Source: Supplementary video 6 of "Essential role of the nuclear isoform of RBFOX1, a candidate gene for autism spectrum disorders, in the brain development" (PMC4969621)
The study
The authors use in utero electroporation to put RNAi plasmids into progenitors lining the ventricles of embryonic mouse cortex, then test what Rbfox1-iso1 does in young cortical neurons.

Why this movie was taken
It follows one Rbfox1-iso1 knockdown neuron migrating in the cortical plate of a cultured brain slice; a companion movie shows a control neuron. In the matching fixed-tissue experiment, EGFP (green) fills the cell and PACKmKO1 (shown red) marks the centrosome; the movie probably uses the same markers. Overlap looks yellow. Yellow arrowhead: centrosome. White arrowhead: nucleus. Other labelled cells are also in view. Single narrow panel; the strip at the top has a different colour balance, which is not explained. Confocal projection of several focal planes; the methods give one stack every 8 to 15 min, but the exact interval here, the scale and the slice orientation are not stated. No clock is printed in the frames shown.

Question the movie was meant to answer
How do the positions of the centrosome and the nucleus, and the distance between them, change over time in a knockdown neuron?

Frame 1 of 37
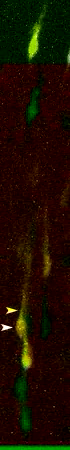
This is a young excitatory cortical neuron in the locomotion phase of its migration, climbing through the cortical plate, normally along a radial glial fibre. In such neurons the leading process extends first, the centrosome then advances into its base, and the nucleus follows in a jump. Microtubules link the two, with dynein pulling on the nuclear envelope and actomyosin contracting, in part behind the nucleus. The gap between centrosome and nucleus therefore widens and closes with each step. Rbfox1-iso1 is a nuclear splicing regulator, so its loss would probably act indirectly, through altered transcripts for this machinery. The movie asks which part of the cycle falters: centrosome advance, nuclear following, or both.

At the start, the marked knockdown neuron is bipolar and polarised, with a spindle-shaped soma and a thin leading process, presumably pointing toward the pia. Its centrosome, as marked, lies just ahead of the nucleus at the base of that process, a short gap of about one soma length or less. Knockdown has thus not abolished polarity or the centrosome-first arrangement here. PACKmKO1 is not resolved as a distinct spot, so the position rests on the arrowhead. Neighbouring labelled neurons share the same elongated alignment, and one abuts the rear of this soma. A single frame cannot tell whether the cell is pausing or between steps.

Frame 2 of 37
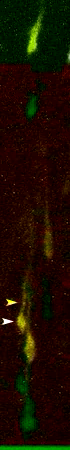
The knockdown neuron takes a small step forward, and its centrosome and nucleus advance almost together. Both marked positions shift along the leading process by only a fraction of a soma length. The centrosome gains slightly more, so the gap widens a little, but by an amount close to the uncertainty of arrow placement. This fits a coupled creep, or the very start of centrosome advance, rather than a nuclear jump; microtubule–dynein coupling is probably still holding the two together.

Much of the advance may be slice drift: the neuron behind shifts about as far as the marked cell, and the cell far ahead more than half as far. Drift is not the whole story for the tissue, because the labelled neuron ahead and to one side moves about three times as far, so faster locomotion is still possible here. The EGFP-only shapes that trail each bright cell at a fixed distance are displaced image copies, so they say nothing about drift. The neuron behind now shows a thin process running alongside the marked soma, suggesting the two share a migratory path, perhaps the same radial fibre.

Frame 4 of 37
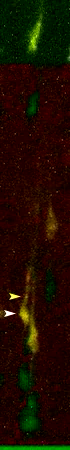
The knockdown neuron completes a small, staggered step: its centrosome leads slightly, then its nucleus catches up. The marked centrosome gains more in the first half of the interval and slows in the second, when the nucleus moves faster. The gap widens marginally and then closes to a little below its starting size. Net nuclear advance is under half a soma length, and each gap change is near the limit of arrow placement, so this is only tentative evidence of a two-stroke cycle. If real, nuclear pulling still works in this cell at low amplitude, probably through dynein and actomyosin.

Drift now looks like a minor contributor, because the cell far ahead barely moves. The neuron abutting the rear keeps pace with the marked cell. The faster neighbour ahead again travels about twice as far, its soma becoming shorter and broader, perhaps as its nucleus moves into the base of its process. Its knockdown status is unknown, so it is not a control.

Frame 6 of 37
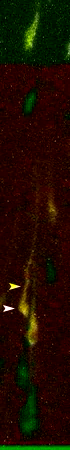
The knockdown neuron separates its centrosome from its nucleus more clearly than before, then moves both forward together. In the first half of the interval the marked centrosome advances along the leading process while the nucleus stays essentially in place, widening the gap by about a third. In the second half both advance by similar amounts, so the gap stays open instead of closing. Centrosome advance therefore still works here. The nucleus follows, but has not yet caught up, so dynein pulling or actomyosin contraction may be lagging; a normal pause before a nuclear jump would look the same.

The soma tapers into a thin process that can be followed farther ahead, consistent with a maintained leading process, though fluctuating focus could reveal it too. Part of the joint advance may be tissue drift, since the neuron behind moves almost as far in the second half and the cell far ahead moves a little the same way. The centrosome is still not resolved as a spot, so the gap rests on the arrowheads.

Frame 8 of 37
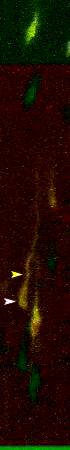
The knockdown neuron again advances its centrosome without a matching nuclear step. In the first half of the interval the marked centrosome moves forward while the nucleus barely does, widening the gap by about a quarter. In the second half both shift equally and the gap persists. Much of that joint shift is probably tissue drift, because the neuron behind moves just as far and the cell far ahead moves about half as far the same way. The gap is unaffected by such drift, so it is the safer readout: after two successive widenings, the nucleus has not closed it.

The soma changes from compact to more elongated, tapering smoothly into the leading process. Cytoplasm, and perhaps the nucleus, may be stretching forward under microtubule–dynein pull, although a focal shift could contribute. This is compatible with inefficient nuclear following after knockdown, but equally with loading before a normal jump.

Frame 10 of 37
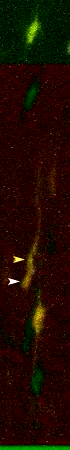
The knockdown neuron now makes its nuclear step and follows it with a fresh centrosome advance. In the first half of the interval the marked nucleus moves forward about four times as far as the centrosome, cutting the gap by about a third. In the second half the centrosome leads again while the nucleus keeps moving, so the gap partly reopens. Both strokes of the cycle therefore still operate here, and the wide gap noted earlier now looks more like loading before a step than a failure of nuclear following.

The blunt rear of the soma becomes tapered as its bulk shifts forward, and the soma then slims. This fits dynein pulling the nucleus along microtubules while actomyosin squeezes from behind, although neither is imaged. Drift cannot explain the step: the neuron behind barely moves, leaving a clear separation, and the cell far ahead shifts slightly backward. The nucleus covers about one soma length over the two frames. That is close to the average pace of the companion control neuron, if the two movies share scale and frame interval, so while it is stepping this cell is not obviously slow.

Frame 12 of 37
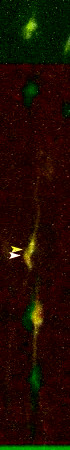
The knockdown neuron now brings its nucleus almost up to its centrosome, the fullest closure of the gap so far. In the first half of the interval the marked nucleus jumps forward while the centrosome barely moves, cutting the gap by nearly two thirds. In the second half both advance by similar amounts, narrowing it slightly further to about a quarter of its starting size.

The cell body as a whole advances only about half as far as the nuclear arrowhead in the first half, and the arrowhead shifts from near the soma's end to its middle, so up to half of that jump may be arrow placement. The rest is a real advance of the soma, whose rear draws forward in both halves and fastest in the second, leaving a shorter, bent soma with a brighter front. That order suggests dynein-driven pulling on the nucleus followed by actomyosin contraction of the rear, though neither is imaged. Drift explains little: neighbours move only slightly.

Nuclear following is therefore not abolished in this cell; any defect would more likely be in how often or how quickly such steps occur.

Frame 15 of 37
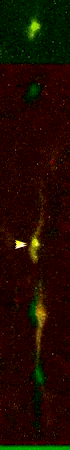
The knockdown neuron finishes closing its centrosome–nucleus gap: its nucleus keeps advancing until it is almost level with the centrosome. The marked centrosome at first moves slightly ahead, then slows and stops, while the nucleus advances steadily by about a third of a soma length. The gap, after a marginal widening, nearly disappears. Neighbours hardly move, so this is not drift.

The soma changes from a bent spindle into a bright, rounded front with a dimmer, tapering rear. The rear draws forward about as far as the nucleus while the front hardly moves, so the cell body shortens. This probably reflects the nucleus and surrounding cytoplasm packing up against the centrosome, pulled by dynein, while actomyosin retracts the rear. The nuclear arrowhead now points to that bright front, so part of the closure could be placement.

Nuclear following is thus nearly complete in this cell. The leading process persists, so the next stroke would need a new centrosome advance, which has not begun. The companion control neuron also closes its gap to a few per cent of its path, and once its marked nucleus passes its centrosome, so near-overlap alone does not indicate a defect.

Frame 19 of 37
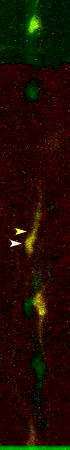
The knockdown neuron starts a new cycle: its centrosome moves out ahead while the nucleus makes almost no net progress. The marked centrosome advances throughout, slowing at the end, and the gap reopens from near zero to just over half a soma length. The nucleus first holds still, then moves forward with the centrosome, stalls, and finally appears to slip back slightly. That reversal is probably arrow placement, because the soma itself does not retreat and the marker returns from its front to its middle. By the same logic, some of the earlier near-closure may have been overstated.

The rear of the soma draws forward, leaving a shorter cell body that tapers into a thicker process base. This suggests actomyosin-driven rear retraction, and probably a cytoplasmic dilation forming where the centrosome sits. The process tip hardly advances, so the centrosome is moving into existing process. Cells behind also shift forward, so drift may contribute to the joint movement but not to the widening gap. Centrosome advance thus restarts despite knockdown; the next test is whether the nucleus follows.

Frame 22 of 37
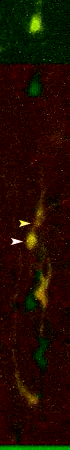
The knockdown neuron keeps pushing its centrosome ahead while its nucleus fails to follow, so the gap grows by about half, to roughly one soma length. Most of that widening comes early: the centrosome advances a little, and the marked nucleus drops back although the soma's rear holds still, so part of it is probably arrow placement. The centrosome then creeps on with the nucleus stalled. Finally both move forward by similar amounts. The neuron behind shifts the same way but the cell far ahead does not, so only local drift could account for this.

The soma rounds into a compact oval, joined by a thin neck to a swelling in the leading process, with the marked centrosome at the neck or the swelling's rear. This supports the cytoplasmic dilation suggested earlier, and probably means the cell is loaded for a nuclear jump that dynein and actomyosin have not yet delivered.

The rearmost labelled neuron, of unknown knockdown status, climbs more than a soma length behind a long, curved process, so the tissue still permits fast migration.

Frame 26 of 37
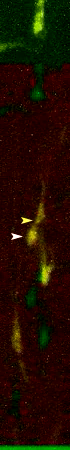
The knockdown neuron largely stalls with its centrosome and nucleus apart, then moves both forward together, without the full nuclear jump that its loaded shape seemed to promise. The marked centrosome holds nearly still for most of the interval while the nucleus barely gains; only at the end do both advance by similar amounts. The nucleus nets about a third of a soma length and the gap narrows by roughly a tenth, within arrow uncertainty. Some of that late shift may be drift, since cells behind also move forward.

The thin neck broadens as the soma tapers into the process swelling. Cytoplasm, and perhaps the nuclear front, is probably being drawn into the neck by dynein pulling, still without effective rear contraction.

Two cells behind travel faster. The nearest gains about a soma length, its process now alongside the marked soma; the rearmost ends with an abrupt forward shift of its soma, leaving a thin trailing process. Locomotion is thus possible here, but their knockdown status is unknown.

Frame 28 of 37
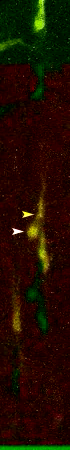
The knockdown neuron advances its centrosome and nucleus together but again delivers no nuclear jump. Both barely move at first, then shift forward by similar amounts, about a quarter of a soma length, leaving the gap unchanged or marginally wider, within arrow uncertainty. The soma's rear draws forward slightly more than its nuclear marker, turning the oval cell body compact and round. This suggests that actomyosin retracts the rear and packs the cytoplasm around the nucleus, while dynein–microtubule coupling carries the nucleus along without closing the gap.

The nearest follower climbs about a marked-soma length or more, moving in both halves of the interval, and its process is now pressed along the marked soma. The rearmost neuron gains mostly in the second half, while the cell far ahead stays put. Uniform drift cannot explain these advances, though local drift could account for much of the marked cell's small step. A prolonged wide gap fits sluggish nuclear following, but a long pause within a normal cycle would look the same.

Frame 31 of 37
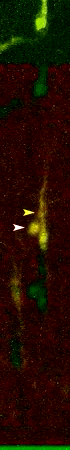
The knockdown neuron creeps forward without making a nuclear jump. Its nucleus gains about a third of the rounded soma's length in small steps and its centrosome about half as much, so the gap narrows by roughly a tenth, within arrow uncertainty. The soma stays round beside the process, so there is still little sign that dynein pulling or rear actomyosin contraction is driving the nucleus through its neck.

The nearest follower moves several times as far in the same period. Its rear draws forward, its cell body shortens, and it ends almost beside the marked soma. A neuron to one side also climbs, mostly late, while the cell far ahead stays put. The tissue therefore permits faster locomotion, but these cells' knockdown status is unknown.

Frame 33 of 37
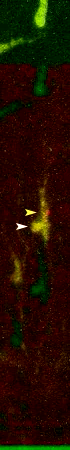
The knockdown neuron stalls again: its nucleus makes almost no headway, and its centrosome edges forward, then gives back the gain. The gap ends near its starting size, about one rounded soma length, and these changes are within arrow uncertainty. Centrosome and nucleus thus stay uncoupled in progress, with no sign that dynein pulling or rear actomyosin contraction is closing the distance.

Labelled neighbours keep moving. The follower draws its rear forward until its cell body merges in projection with the marked soma, and the neuron to one side climbs about a soma length early, then slows. This makes a general block on migration unlikely, although their knockdown status is unknown.

A compact PACKmKO1-like spot appears at the end, level with the centrosome arrowhead. It supports that placement only tentatively: it lies on the far edge of the overlapping processes, so it could be the follower's centrosome or a transient speck. The overlap also makes it uncertain which process belongs to the marked neuron.

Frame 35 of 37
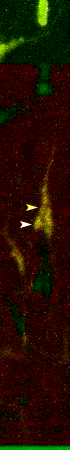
The knockdown neuron advances its centrosome again while its nucleus barely follows, so the gap reopens by about a fifth, to slightly more than one rounded soma length. Most of the centrosome's gain comes early and then slows; the nucleus creeps a little and stops. The change is small but continues in one direction, and the cell far ahead barely moves, so drift is an unlikely cause.

A thin process now reaches well over a soma length farther ahead than before, in both halves of the interval. A leading process is probably extending, although it runs from the point where the marked cell and the follower converge, so either could own it, and a focal change could have revealed it.

The soma narrows and elongates, its front tapering toward the marked centrosome. This suggests that dynein–microtubule pulling is stretching the cell body forward without yet moving the nucleus through the neck, though the follower's cell body, now resolved as a separate lobe beside it, complicates the outline.

The neuron to one side draws its rear forward, mainly late. The PACKmKO1-like spot fades to a diffuse patch and then disappears, weakening it as support for the centrosome arrowhead. Centrosome advance thus outpaces nuclear following, but a normal pre-jump pause is still possible.

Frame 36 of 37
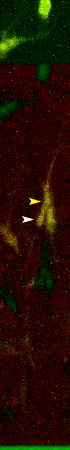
The knockdown neuron moves its centrosome and nucleus forward together, by about a third of a soma length each, so the wide gap neither closes nor grows. Much of this may be tissue drift, because the cell far ahead, which had stayed put, now shifts forward by a similar or slightly larger amount. Nuclear catch-up is therefore still missing, and the most that can be claimed is coupled creep along the process.

The soma draws out into a slimmer wedge that tapers toward the marked centrosome, its rear advancing slightly less than the arrowheads. This suggests continued forward tension, probably dynein–microtubule pulling, without enough rear contraction to push the nucleus through. A clear cleft now separates the soma from the follower's, and the two converge on what may be a shared path, so some of the slimming could be better separation.

The neuron to one side advances several times farther, so drift does not explain its movement.

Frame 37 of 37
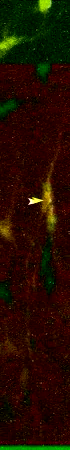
The knockdown neuron finally delivers the missing nuclear jump: its nucleus advances about one soma length in a single frame interval and draws level with its centrosome, which hardly moves. The gap drops from a wide, long-held value of about one soma length to near zero. The cell far ahead shifts only about a third as far and a neighbour to one side ahead hardly moves, so drift cannot explain this.

The soma leaves its place beside the follower and now fills the former neck and process swelling as a thick spindle, with the follower's cell body behind it. The EGFP signal lost beside the follower is matched by a gain farther forward, as expected if the cell body moved and did not simply leave focus. Stored tension was probably released as dynein pulled the nucleus and actomyosin squeezed from behind, though neither is imaged. Overlap with the follower leaves some doubt about cell identity.

The long wide gap was therefore a delayed nuclear step, not a permanent failure. This cell completes two near-closures, separated by a long stretch with its centrosome well ahead. The companion control neuron never holds a gap that wide for more than two frames running, which supports irregular, delayed nuclear following after Rbfox1-iso1 loss, though each movie shows a single cell.

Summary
A migrating cortical neuron advances its centrosome into the leading process, then pulls its nucleus after it, normally using microtubules, dynein and actomyosin (none imaged here). This knockdown neuron remains polarised and completes two near-closures of the gap. If the methods' 8–15 min interval applies, frame 37 falls about 5–9 h after frame 1.

By about frame 8 the centrosome has moved ahead to the widest gap. The nucleus then steps forward and almost reaches it by frame 15. The centrosome restarts by frame 19. Through about frame 36 the nucleus mostly creeps while the gap stays open, and the soma rounds beside a swelling in the process. In the final interval the nucleus draws level.

EGFP-only shapes behind the bright cells are displaced image copies and were not used. Some small shared forward movement may be drift.

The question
Both arrowheads advance unevenly, and the gap widens (frames 1–8), nearly closes (8–15), reopens (15–22), persists (22–36) and closes (37). Over frames 8–19 the nucleus covers nearly half its total advance, against about an eighth over 19–31. Centrosome advance and nuclear following therefore both survive knockdown in this cell, but nuclear following is irregular and once long delayed.

The companion control neuron differs clearly. Its nucleus travels about three times as far in almost the same number of frames, and its gap averages about two thirds as wide. Its gap reaches half of the knockdown cell's maximum for at most two frames running, against 17 here (20–36). The centrosome is slowed about as much as the nucleus, so the knockdown cell migrates slowly overall and also holds its gap open. A longer gap was also reported after knockdown of the cytoplasmic isoform, Rbfox1-iso2 [PMC4617638]. A truncated BICD2, a dynein adaptor, likewise leaves the centrosome ahead of a stationary soma [PMC7362644], so weak dynein–nucleus coupling is one plausible cause, untested here.

The comparison is one cell against one cell and assumes equal scale and frame interval. Distances depend on the arrowheads, because the centrosome is not reliably resolved. The final closure is less certain because two somata overlapped.

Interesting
First, the soma rounds beside a swollen process for many frames (around 22–31), then apparently jumps. Forward tension may build until the nucleus passes the neck, or rear contraction may switch on late. Confidence is moderate for the shape, low for the cause. Image a nuclear label with myosin II and dynein reporters, and test rescue with RNAi-resistant Rbfox1-iso1.

Second, a neighbouring neuron catches up, presses alongside and seems to share the path (frames 28–37). Contact could obstruct the nucleus, or both cells could simply use one radial fibre. The overlap could even hide an exchange of identities. Confidence is moderate for proximity, low for an effect. Use sparse multicolour labelling with marked radial glia and compare isolated with paired neurons.

Third, from about frame 6 to 33 the visible process tip makes no net advance while the centrosome climbs steadily toward it, so the process ahead of the centrosome shrinks to less than half. Around frames 34–35 a thin process reaches forward, shortly before the nuclear jump. Tip growth may therefore stall and then restart, and renewed tension could help pull the nucleus. Confidence is low, because the dim tip may leave focus and the late process may belong to the follower. Track tip, centrosome and nucleus in three dimensions in control and knockdown neurons.

